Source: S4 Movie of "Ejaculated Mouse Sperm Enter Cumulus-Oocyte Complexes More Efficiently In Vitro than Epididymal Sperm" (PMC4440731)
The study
The authors compare ejaculated sperm, flushed from the uterus of mated females within 30 min of coitus, with epididymal sperm, which have not met male accessory gland secretions. Both come from CD1 mice and are incubated in capacitating medium (37°C, 5% CO2), which prepares sperm for fertilization.

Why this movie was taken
It records the swimming of ejaculated sperm 2 h after the start of capacitating incubation. There is one panel, with no fluorescent marker; sperm look bright on a dark background. The methods give negative phase contrast, a 10x objective, 60 frames/s, and agarose-coated slides in a chamber about 20 µm deep; whether all of these apply to this clip is not stated. The mouse sperm head has a hook; earlier work classed strong flagellar bending as pro-hook (main bend towards the hook side) or anti-hook (opposite side). No clock or scale bar is shown; playback speed is unknown.

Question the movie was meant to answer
How do these sperm swim, and how is the main flagellar bend oriented relative to the hook of the head?

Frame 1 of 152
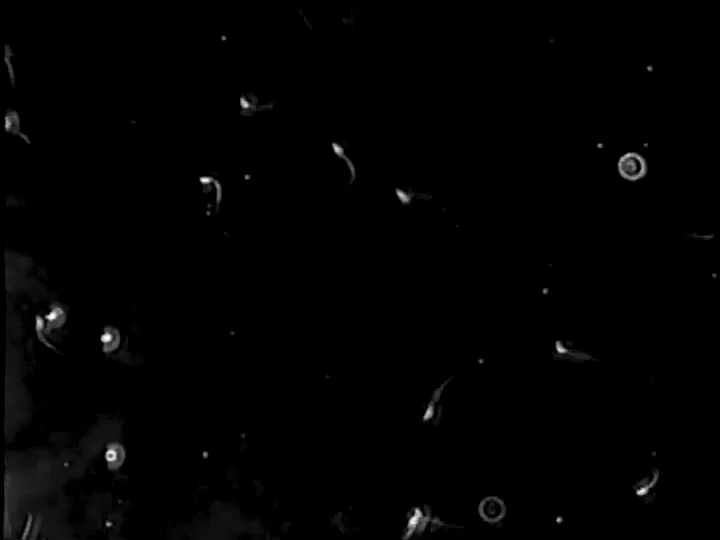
Each mouse sperm is a self-propelled cell: a hooked head carries the DNA and acrosome, and a long flagellum drives it. In the flagellum, dynein motors slide axonemal microtubules, fuelled by midpiece mitochondria and by glycolysis further down the tail. In capacitating medium, bicarbonate normally raises cAMP and PKA activity, while calcium entering through CatSper channels makes the beat deeper and more asymmetric (hyperactivation). Earlier mouse work linked pro-hook bends to CatSper entry and anti-hook bends to calcium release from internal stores, so the bend's side hints at the calcium source. Here the sperm have also met accessory gland secretions and the uterus, and the movie probes how they swim after 2 h.

At this moment the sperm are dispersed, mostly single cells, caught at different bend phases. Several bend their proximal flagellum into a smooth arc, and one holds it almost at a right angle to its head; others are nearly straight. The thin distal tails are mostly too faint to follow. The round bodies are probably other cells or droplets from the uterine flush, some lying beside sperm heads. One frame cannot separate an active bend from a fixed curvature, and the hooks are not clearly resolved, so motility and pro- or anti-hook orientation remain open.

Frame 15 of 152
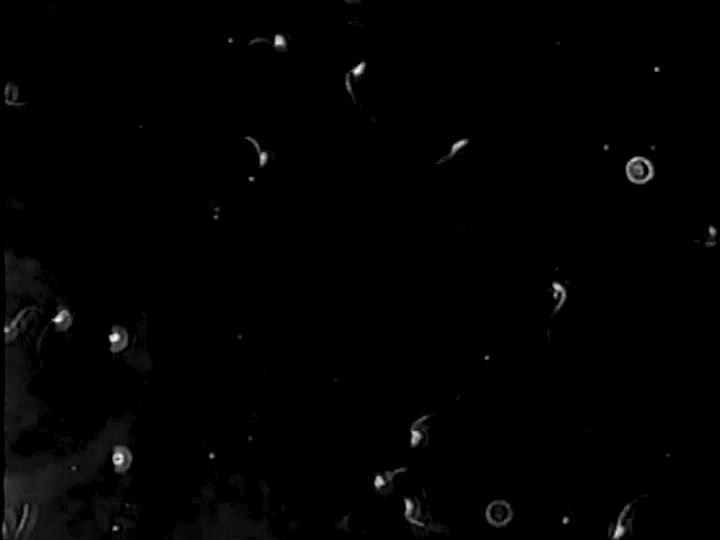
The sperm are actively motile: their flagella beat in large alternating bends, so the earlier arcs were beat phases, not fixed curvature. Several cells advance by four to six head lengths, in different directions. As the proximal flagellum bends one way and then the other, the head swings widely, sometimes by about a right angle, because the drag-balanced cell body must counter-rotate against the tail. Switching of dynein activity between opposite sides of the axoneme probably drives this reversal. Paths are not all straight: the upper-left sperm curves clockwise through more than a right angle, which suggests that its two opposing strokes are unequal. Net progress despite such deep bends means this is not simply hyperactivated thrashing in place.

A sperm that began beside a stuck head at the left beats and swims out of the field. The stuck head keeps its place and shows a faint, still tail, whereas the bright bodies near it show no tail and may not be sperm. At the lower edge one sperm separates from a close neighbour. Heads alternate between broad and narrow, which suggests rolling as well as yaw. Because rolling would flip the hook's apparent side, and hooks remain poorly resolved, pro- or anti-hook dominance cannot yet be called.

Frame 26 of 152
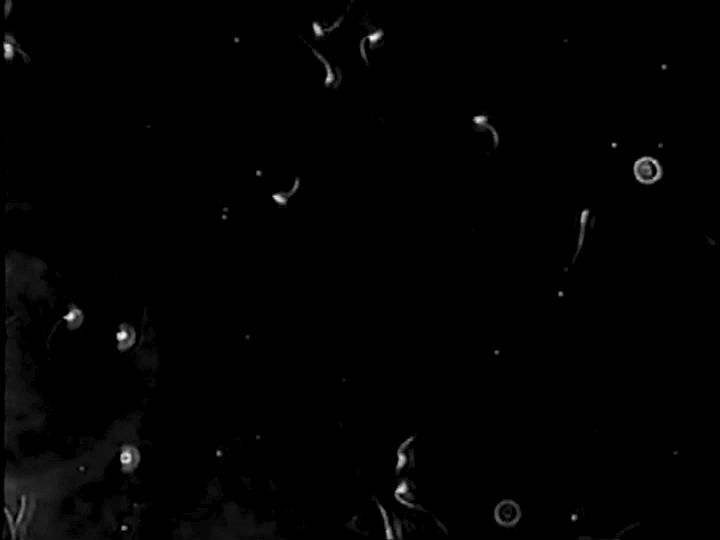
The sperm keep beating with deep bends that alternate from one side to the other, but cells convert this beat into progress differently. The sperm on the right, heading past the large round body, flips its proximal bend repeatedly, often within one or two frames, yet moves forward by several head lengths on a fairly straight path. Near-equal opposing strokes would largely cancel sideways, leaving forward thrust. The upper-centre sperm folds almost into a J, then turns its path by roughly a right angle to its left and gains less ground. A stronger bend on one side, perhaps from calcium modulating dynein, could steer it; rolling or surface contact could also contribute. The left-of-centre sperm curves the other way, clockwise, so cells are being steered to both sides.

Near the upper edge, an incoming sperm passes among two others without visible attachment. The one head at the left with a visible tail keeps its position and its tail arc, supporting a stuck or immotile state. Reversals are too coarsely sampled for a reliable beat frequency, and unresolved hooks still prevent calling pro- or anti-hook bends.

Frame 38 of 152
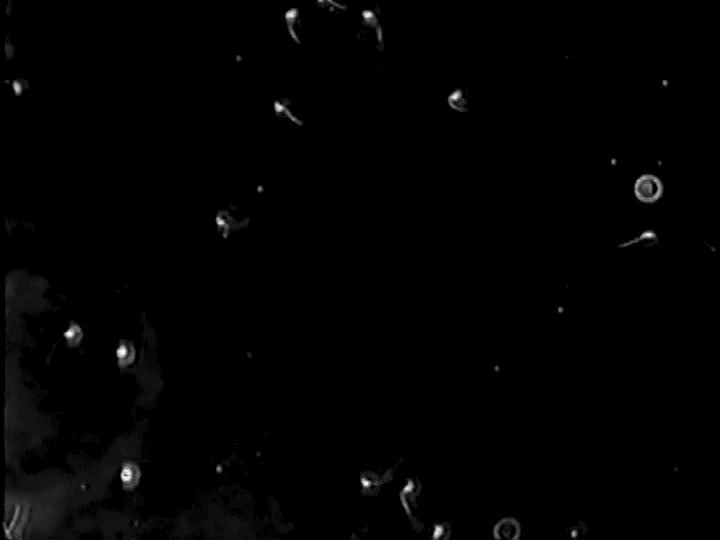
The free sperm still alternate deep bends from side to side, and the net effect is a zigzag laid on a curved path: the head swings with each reversal while the cell gains about four head lengths. The sperm left of centre shows this well, its flagellum trailing first from one side of the head and then the other. The upper-central cells swing as widely and progress about as far, but they curve, one of them round a tight clockwise circle.

The sperm near the large round body, earlier nearly straight, bends strongly and leaves along a path roughly at right angles, also clockwise. An imbalance between opposing strokes probably steered it, although rolling or the nearby body could contribute. At the lower edge, neighbouring sperm move apart, with no sign of lasting adhesion.

The late downward shift of the stuck head matches that of all stationary particles, so the whole field moved. That head keeps a faint tail arc unchanged, which supports a non-beating sperm. Bends reach both sides of the axis, but unresolved hooks still prevent naming the dominant direction.

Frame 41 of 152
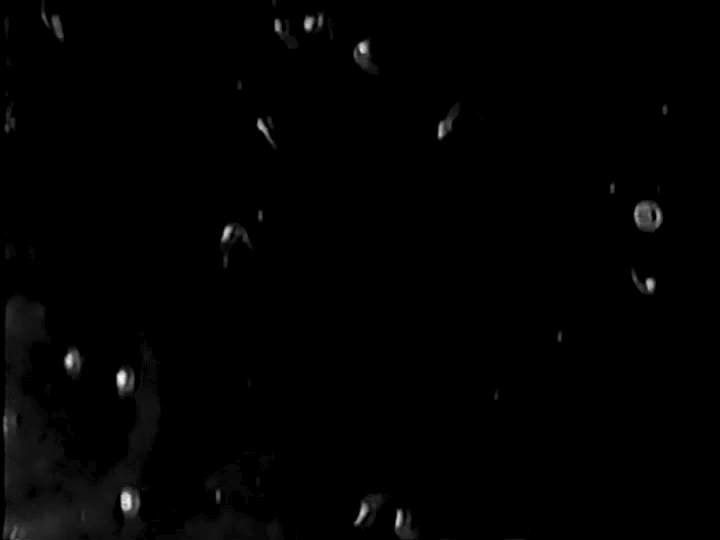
The sperm keep cycling through deep bends, and some of them are turning as they do so. The sperm below the large round body swings its head round and swims on, tail trailing, continuing its clockwise turn. The upper-right sperm uncurls from a tight fold into a nearly straight tail, then bends and swings its head far round. The head's jump is mostly beat, because the averaged path gains only about a head length, little less than its usual rate. The fold resembles hyperactivated bending, although rolling could exaggerate it.

At the lower edge, the left-hand sperm of the pair arches its proximal flagellum toward its neighbour, but passes through flatter and oppositely curved shapes in between. Its arch is therefore one phase of a repeating beat, not a sustained one-sided bend, and the head advances slowly, perhaps because surface contact slows it.

The stuck head moves only with the field, and its late stretching is motion blur, not a shape change. The same blur hides the hooks, so pro- or anti-hook bending stays unassigned.

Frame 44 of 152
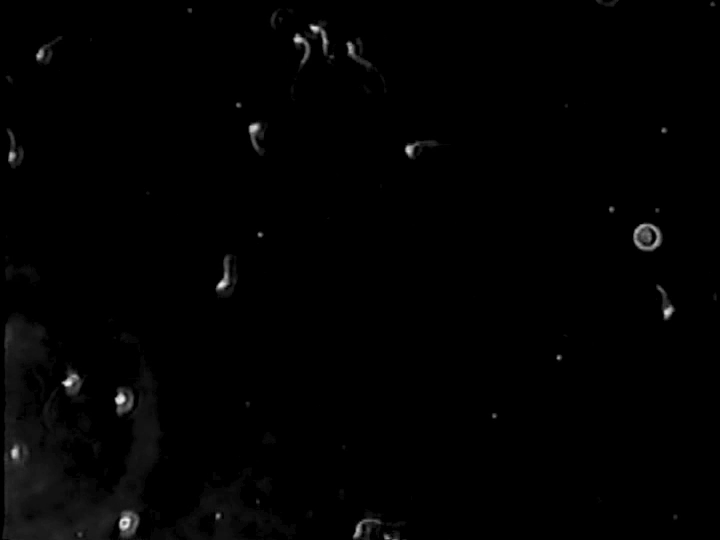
The left-of-centre sperm is turning: its head, with the flagellum arched over behind it, swings sideways, the cell curls into a tight C and then straightens. Its path begins to swing counterclockwise, from sideways to downward. That is opposite to the clockwise arc it swam in the first frames. In other mouse sperm, an infrequent roll reverses the direction of circling because the asymmetric bend then faces the other way (PMC4354980); a roll or a change in the stronger bend could explain this case. Part of its apparent jump is the whole field moving down.

The upper-right sperm weakens the earlier impression of turning in place: its tail opens into a shallow wave and it moves steadily head-first. The upper-left sperm still flips its proximal bend from side to side. Near the top, two neighbours splay apart, then curve similarly, but too briefly to show synchrony.

The lower-edge sperm flattens and then arches again about four frames after its previous arch, so it too is beating rhythmically. The tail arc of the stuck head stays fixed as the field settles. Sharper heads still show no reliable hook, so bend orientation remains open.

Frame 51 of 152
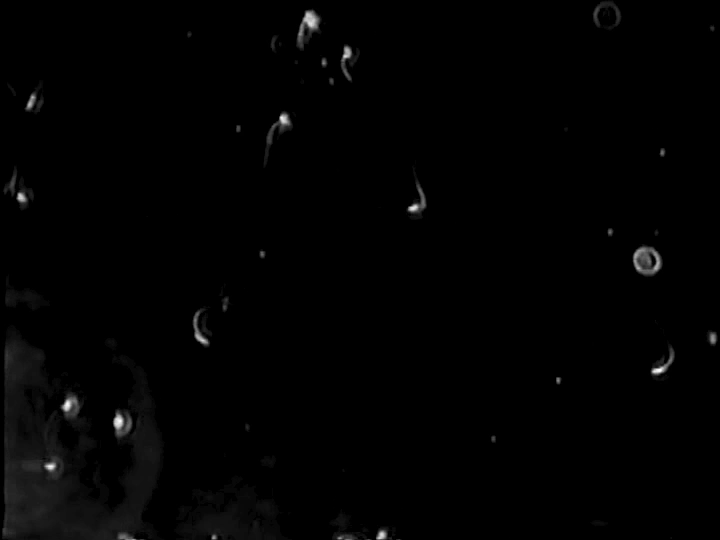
The motile sperm now settle into repeating beats in which two deep opposing bends follow each other and the cell advances head-first. The left-of-centre sperm hooks its head sharply away from its tail, straightens, arches to the opposite side, then repeats the sequence in about four frames. The upper-right sperm turns counterclockwise by roughly a right angle and shows a similar cycle. That short cycle suggests dynein activity switching sides regularly. It would be about 15 beats per second at 60 frames/s, but only 7 or 8 if this clip, like a companion clip whose clock advances one second per 30 frames, plays at 30 frames/s. Both cells gain about three head lengths beyond the field's drift, so deep bending need not stop progress.

At the left edge, the lowest sperm near the stuck head swings its tail and moves inward, so it is motile; the stuck head and the round body beside it only drift with the field. Near the top, two sperm overlap and can no longer be separated, which does not establish attachment. The hooks remain unresolved, so the dominant bend direction stays open.

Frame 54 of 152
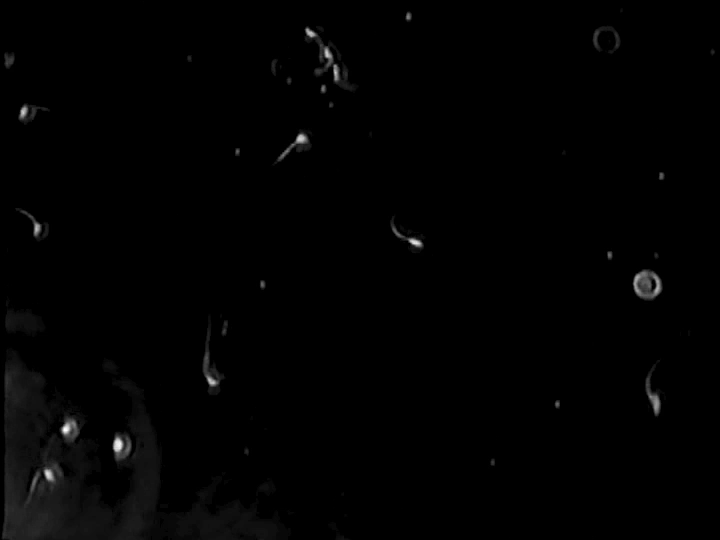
The motile sperm send bends down the tail rather than simply flexing it back and forth. In the sperm left of centre, the C-shaped arch becomes an S within a frame, as a new opposite bend appears near the head while the old one persists further back; the flagellum then straightens and the head hooks over again. Dynein activity has probably switched sides at the base before the previous bend has run out, so thrust continues and the cell advances beyond the field's drift.

The central sperm curls tightly, then flips its tail to the other side in one frame; its head gains about one head length while it keeps to its counterclockwise course. The sperm below the large round body swings its head through about a right angle with the beat, while its averaged path turns more gradually, clockwise. Beside the stuck head, the lowest sperm swims against the drift, tail trailing, confirming that it is motile. Near the top, sperm converge and overlap, possibly just crossing. Hooks remain unresolved, so pro- or anti-hook bending stays open.

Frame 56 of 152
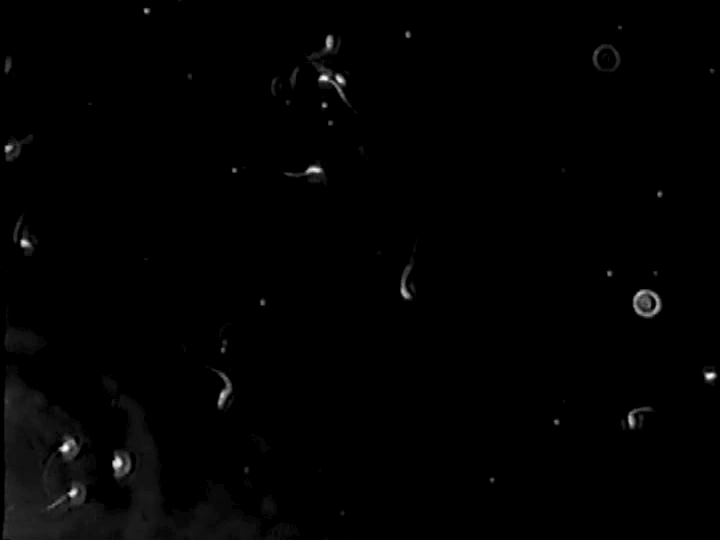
The sperm are caught half a beat apart, so their heads appear to jump by different amounts while their averaged progress is similar. The central sperm's flagellum bows to one side, reverses, and ends bowed to the other. Its head swings almost three head lengths, but the averaged path advances by less than one. The left-of-centre sperm and the one below the large round body also reverse their bends and also gain about a head length. Most of the head movement is therefore yaw, the counter-rotation of the cell body against the proximal bend, and only a small part is progress.

Two frames hold a reversal, not a full cycle, which fits the four-frame beat seen just before. Dynein activity probably switches sides once in this interval in each cell.

Near the top, three separate heads resolve before two converge again, favouring crossing over attachment. Hooks remain unresolved, so neither bend can be named pro- or anti-hook.

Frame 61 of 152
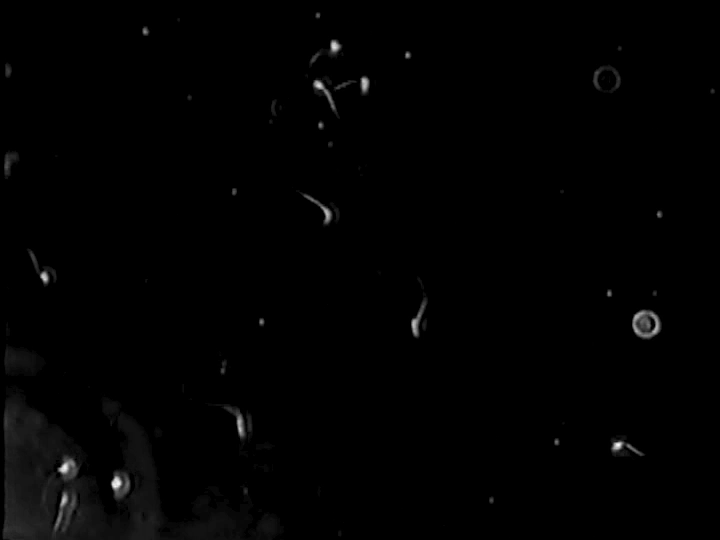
The free sperm keep initiating a new bend at the base of the flagellum while the previous one is still running out toward the tip. In the sperm to the right of the stuck head, a U-shaped bend holds the head out sideways, then a sharp opposite bend forms just behind the head while a faint distal piece still curves the old way. By the end it has broadened into an arch like the starting one. It gains about two head lengths beyond the field's drift.

The central sperm completes a similar cycle in four to five frames and gains about as much. One image in this stretch repeats the one before it, apparently standing in for a lost frame, so the count of frames per beat still holds. The sperm below the large round body swings its tail round and keeps turning clockwise, perhaps from unequal strokes that rolling does not average out.

Near the top, the two overlapping sperm separate with distinct tails, so they were probably crossing, not bound. Both bend directions are deep, but unresolved hooks still prevent naming either pro- or anti-hook.

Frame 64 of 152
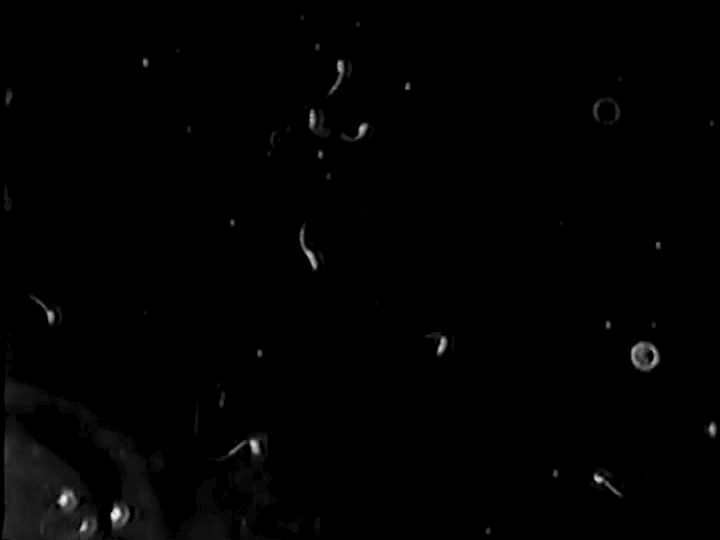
At least two free sperm come close to completing a beat in this interval, and each turns it into a little over a head length of travel beyond the field's drift. In the sperm to the right of the stuck head, the head hangs down from a sideways tail, swings out as the proximal flagellum bends the opposite way, then drops back toward its starting pose. The sperm below the large round body also returns to its starting shape while its path goes on curving clockwise. Alternating dynein activity would explain such a return, because neither bend persists. Three to four frames per beat would be about 8 to 10 Hz at 30 frames/s, or twice that at 60.

The central sperm swings from a U into the opposite bend in one frame. Its sideways shift is its direction of travel, because its counterclockwise path is now swinging from downward to sideways; it gains more than a head length along it.

Near the top, three sperm spread apart, each with its own tail, further supporting crossing over adhesion. Both bend directions remain prominent, but unresolved hooks still leave pro- and anti-hook unassigned.

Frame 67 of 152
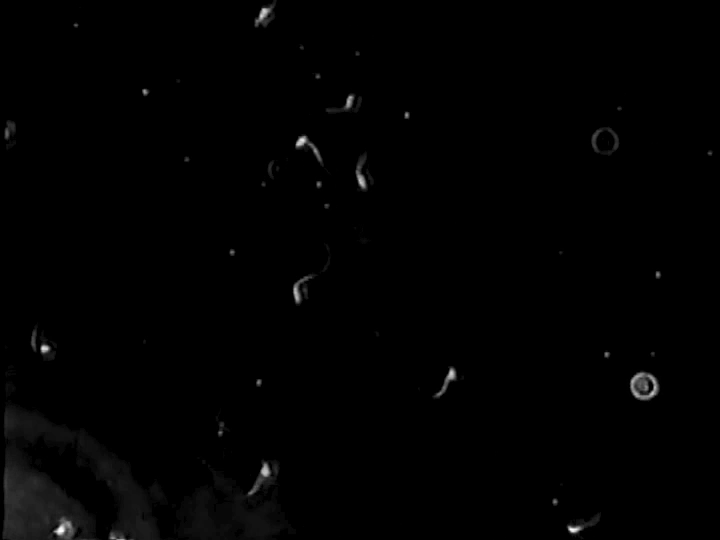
The free sperm are swinging their heads across the tail axis as the basal bend reverses. To the right of the stuck head, and left of the large round body, two heads sweep from one side of the tail to the other through about 150 degrees in three frames, and each cell gains about one head length beyond the field's drift. Dynein activity has probably switched sides at the base of each. The cell beside the stuck head ends in the opposite pose, so it is out of step with a three-frame sample and its beat must be longer or shorter than that.

Both cells are also curving counterclockwise, while the sperm below the large round body flips its bend and advances about a head length along a clockwise path. A persistent imbalance between opposing strokes could steer each of them. Near the top, one sperm turns through at least a right angle and swims away from its neighbours, again showing no adhesion.

The left-of-centre sperm now shows a faint distal tail curving opposite to its sharp proximal bend, supporting wave propagation. Hooks remain unresolved, so pro- or anti-hook bending cannot be assigned.

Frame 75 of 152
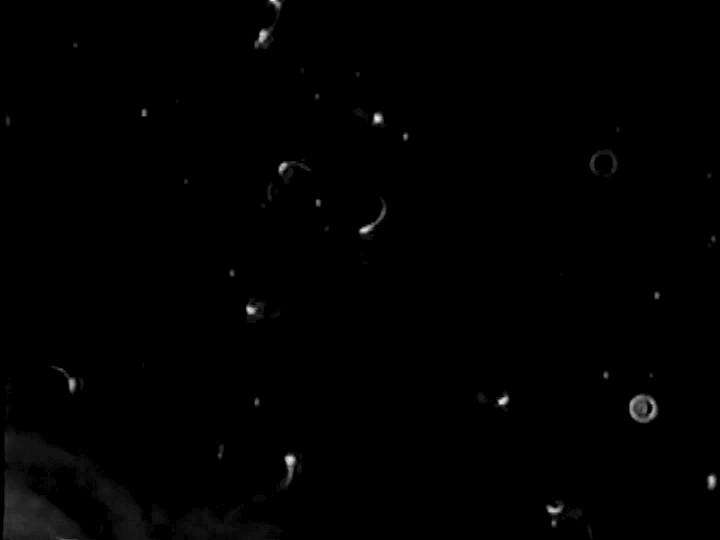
The motile sperm are making regular progress along mostly curved paths, because each deep bend is soon answered by the opposite one. The sperm to the right of the stuck head and the right-hand cell of the central group both return to a similar tail pose about every four frames. In roughly two beats they gain about three head lengths beyond the field's drift. The sperm left of the large round body gains about four head lengths, its head swinging from one side of the path to the other. Alternating dynein activity that nearly balances over the cycle could explain this zigzag. Another possibility is rolling once per beat, which in other mouse sperm lets an asymmetric beat produce a straight average path (PMC4354980).

The four-frame repeat in separate cells is about 7 or 8 Hz at 30 frames/s, or 15 Hz at 60.

The lower central sperm turns by roughly a right angle as it continues round its small clockwise circle, and briefly loses its visible tail, probably by tilting or rolling. The topmost sperm moves only with the drift, so it may be stuck. Deep bends occur on both sides of the axis, but unresolved hooks leave pro- and anti-hook unassigned.

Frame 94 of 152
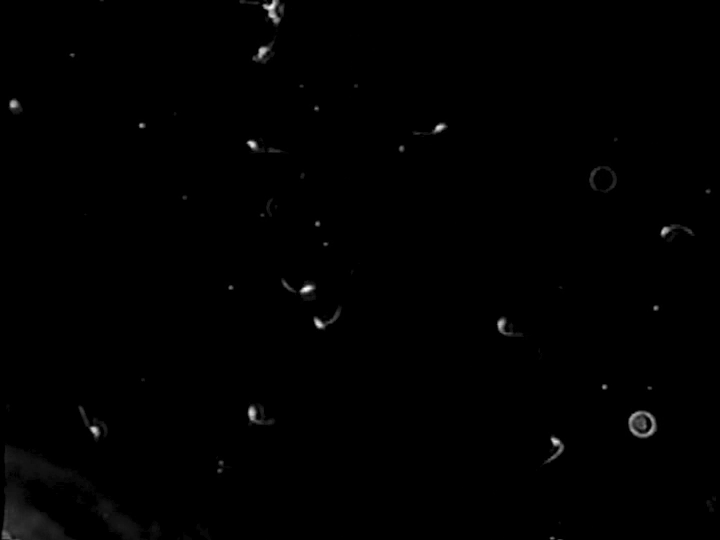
Most free sperm progress, but several are following loops rather than straight tracks. The sperm that was approaching the large round body bends its path counterclockwise by more than a right angle and swims away, its head leaning to one side and then the other, and ends about seven head lengths from where it began, beyond drift. If a mouse head is about 8 µm, that is near 95 µm/s at 30 frames/s or 190 µm/s at 60, so the speed depends on a frame rate the clip does not show.

The central-group sperm zigzags along, while the left-of-centre cell goes on round its tight clockwise circle until the two swim side by side, apparently unattached. Its circle is only about five head lengths across. In other mouse sperm, cells that do not roll circle because the beat is asymmetric (PMC4354980), so a lasting imbalance of strokes is likely here. The upper-right cell advances with gentler head swings, so beat depth differs between cells.

The topmost sperm moves only with the field, its faint tail reaching a bright clump just above, so it may be tethered there. Hooks remain unresolved, leaving pro- or anti-hook bending unassigned.

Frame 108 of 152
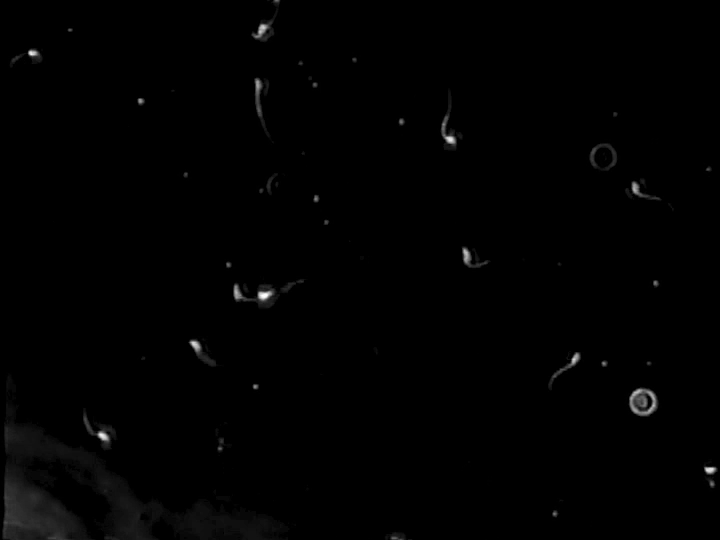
Most free sperm stay progressive, and two near the top turn gradually clockwise while they keep swimming. The left one returns to nearly the same hooked pose about five frames apart, gaining two to three head lengths beyond drift, so alternating dynein activity is still producing thrust. The upper-right sperm first swims almost straight, then bends its flagellum sharply behind the head as its path turns by more than half a right angle. It turns steadily over several beats, in the sense it was already curving, which points to a lasting bias between its strokes rather than a single steering bend.

The sperm right of centre, with a deeper beat, curves the opposite way, counterclockwise. The lower central sperm covers five to six head lengths, among the fastest, on a nearly straight path. The central pair overlaps, then travels within about two head lengths in single file, with different tail shapes. That argues against a rigid bond, but my "unattached" reading is less secure because contact or shared heading could keep them close.

The topmost sperm again moves only with the field, supporting tethering. Hooks stay unresolved, so bends cannot be called pro- or anti-hook.

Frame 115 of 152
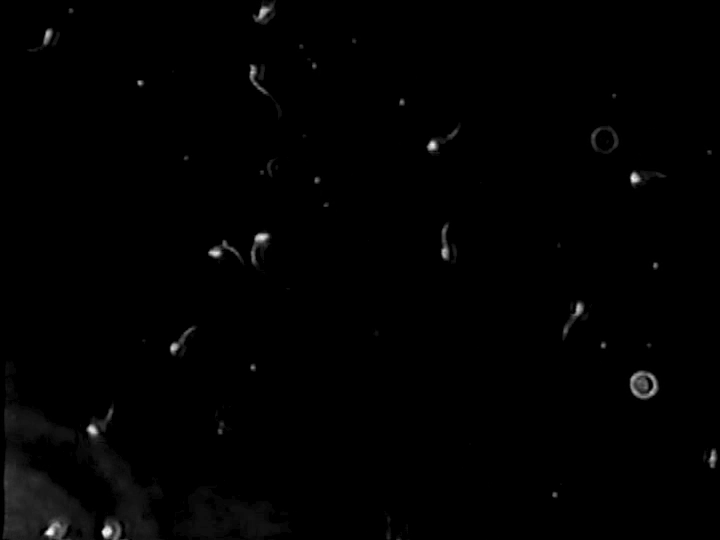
The free sperm keep a regular alternating beat, and the clearest repeats now differ by cell. The right-of-centre sperm passes from straight, through a flipped bend, to head-down, and repeats that sequence about four frames later; the sperm below the central pair repeats its own about five frames apart. Both gain two to three head lengths beyond drift, so dynein switching probably stays regular while its rate varies from cell to cell. That would be about 6 to 8 Hz at 30 frames/s, or 12 to 15 Hz at 60, if aliasing is absent.

The beat alone does not ensure progress: the sperm below the tethered cell flips its head repeatedly and goes nowhere, as does the cell beside the empty ring. Surface contact or unbalanced strokes could hold them back.

The central pair separates, and the two heads end up pointing opposite ways on distinct tails, which now favours the "unattached" reading I had weakened. Hooks remain unresolved, so pro- or anti-hook bending stays unassigned.

